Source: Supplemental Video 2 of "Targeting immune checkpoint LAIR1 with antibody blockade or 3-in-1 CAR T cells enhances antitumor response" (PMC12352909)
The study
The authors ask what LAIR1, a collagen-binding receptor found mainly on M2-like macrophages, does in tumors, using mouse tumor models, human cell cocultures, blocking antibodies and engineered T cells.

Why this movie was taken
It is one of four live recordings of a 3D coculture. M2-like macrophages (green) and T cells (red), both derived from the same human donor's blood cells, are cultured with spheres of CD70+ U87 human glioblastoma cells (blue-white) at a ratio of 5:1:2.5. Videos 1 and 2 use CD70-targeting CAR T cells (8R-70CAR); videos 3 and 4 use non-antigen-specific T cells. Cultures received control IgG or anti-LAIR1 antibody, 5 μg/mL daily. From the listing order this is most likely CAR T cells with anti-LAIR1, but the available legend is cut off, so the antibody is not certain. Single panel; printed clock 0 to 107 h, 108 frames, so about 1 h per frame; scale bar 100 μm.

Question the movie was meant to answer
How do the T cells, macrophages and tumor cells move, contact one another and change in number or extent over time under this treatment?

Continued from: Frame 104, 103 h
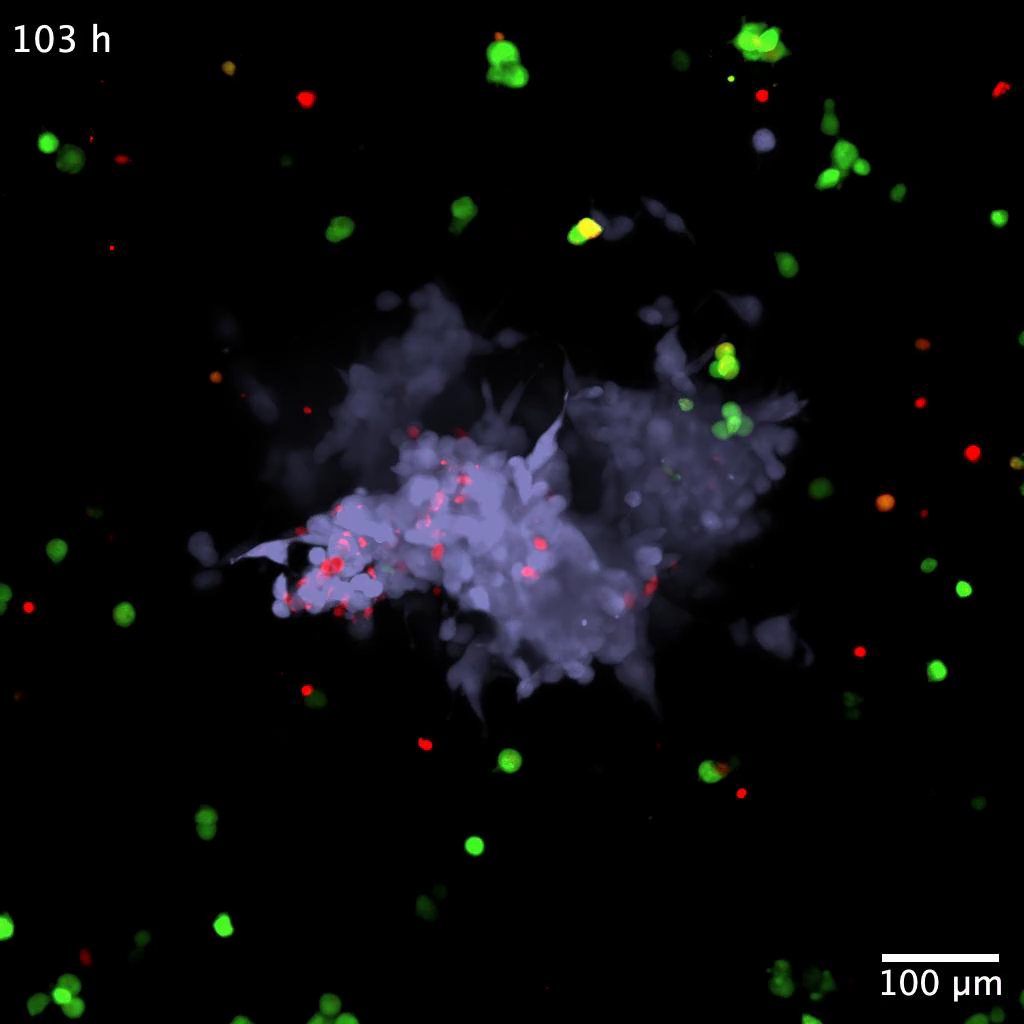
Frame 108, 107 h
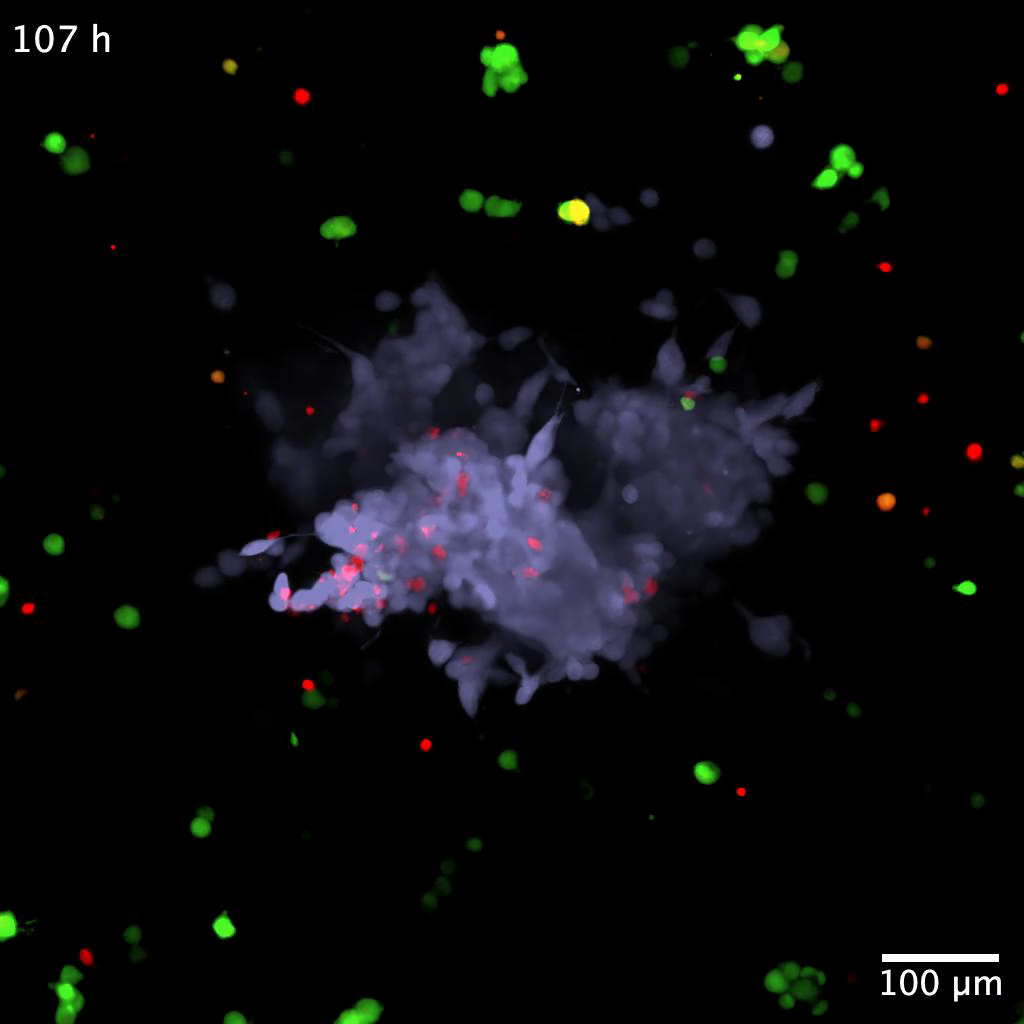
The T cells end the recording still embedded in a persistent tumor, whereas most macrophages have let go of its upper-right lobe. The cluster there spreads or shifts at 104 h and is gone by 105 h, leaving two or three small or single cells, so adhesion was weak; moving out of focus is also possible. Faint macrophage signal reappears at the left-lobe junction, so some cell or debris stays there.

T-cell signal stays dense in the left lobe, where a gap opens between U87 strands and the tapered cell thins to a slender tether. CAR-driven damage or retraction could explain this. Elongated T cells also reach the upper cleft and upper-right lobe at 106 h, where one lies against a remaining macrophage, so not every T cell has stalled.

The lower-right tumor process rounds up at 104 h with a faint T-cell signal on it, shrinks at 105 h and is nearly gone by 106 h, through killing, retraction or focus. Two or three T cells stay just above it. Outlying spindle cells round up or separate above. Still, the mass keeps the footprint it had at 103 h: killing looks local and incomplete, and this movie alone does not show what LAIR1 contributes.

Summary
CAR T cells, if these are 8R-70CAR, should find CD70+ U87 cells by crawling, then kill through synapses. M2-like macrophages may restrain them, partly through collagen-triggered LAIR1 signaling. At 0 h the tumor was about 320 μm wide and nearly free of T cells. T cells reached its edges by 13 h, while tumor cells spread outward. At 16 h all four cultures of the experiment jumped, so handling and a changed imaging depth, not biology, probably explain most of the tumor's sudden new outline. Small tumor-cell fragments appeared beside a T cell at 17 h, and a longer-lasting probable death followed at 24–27 h. T cells concentrated on the left lobe from 42 h, reaching about ten signals by 68 h, then extended into the central mass by 103 h. Damage stayed local: cells broke up at the left lobe's lower edge at 45–49 h and its tip at 78–80 h, at the lower-right edge at 66 and 101 h, and below the mass at 81–90 h, mostly with T-cell signal on or beside them. Macrophages mostly stayed outside; a cluster occupied the upper-right lobe from 72 h, probably took up a spent T cell there, and left by 105 h. The tumor's footprint still held at 107 h.

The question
The movie answers this partly. T cells clearly moved onto the tumor: counted signals over it rose from one at 0 h to about 26 at 107 h, while those outside fell from about 40–50 to 20. Recruitment contributed; division is unproven, and fragments inflate late counts. Macrophages moved less, contacted T cells throughout and touched the tumor locally, mainly at 72–104 h, without obvious net change in number. Tumor footprint grew by about a third from 16 to 48 h and then held within a few percent, despite the probable deaths. Extent is not live-cell mass, because spreading and focus affect it.

The companion movies help with one part. The two cultures with nonspecific T cells, measured the same way, end with only four or five T-cell signals over the tumor, so lasting accumulation fits CD70 recognition. The other CAR T culture ends with about 55 signals and almost no growth in footprint since 16 h (about 1%, against 37% here and 17–23% in the nonspecific cultures). This culture is therefore the weaker CAR response of the two, and its antibody should not be assumed. With one culture each, different tumor sizes and a cut-off legend, the effect of LAIR1 blockade cannot be judged.

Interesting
First, T cells outside the tumor stop moving. About a tenth kept their places over 13 h early on (19–32 h), but more than half did from 59 h, and 12 of 23 at 68 h had a T cell in the same place at 107 h. This probably means death or arrest away from antigen. I am confident they stop, but not why. Viability dye, calcium imaging and added IL-2 would help distinguish the causes.

Second, macrophages may clear spent T cells. A round T-cell body that had not moved on the upper-right lobe since 59 h was overlapped by an arriving macrophage at 72 h, and at 73 h its place was empty and a macrophage carried the signal. My confidence is moderate. A different macrophage above the tumor gained T-cell-channel signal slowly from 35 h without a T cell seen against it, which favors autofluorescence in an ailing cell. Confocal stacks, a pH-sensitive T-cell dye and macrophage-only controls would separate the two.

Third, T cells favor the left lobe over the right for more than 60 h. Local CD70, chemokines or looser matrix could attract or retain them; imaging depth may exaggerate the contrast. I am fairly sure of the pattern, unsure of its cause. Endpoint CD70 and collagen staining, CD70-knockout patches and replicate spheres would test this.

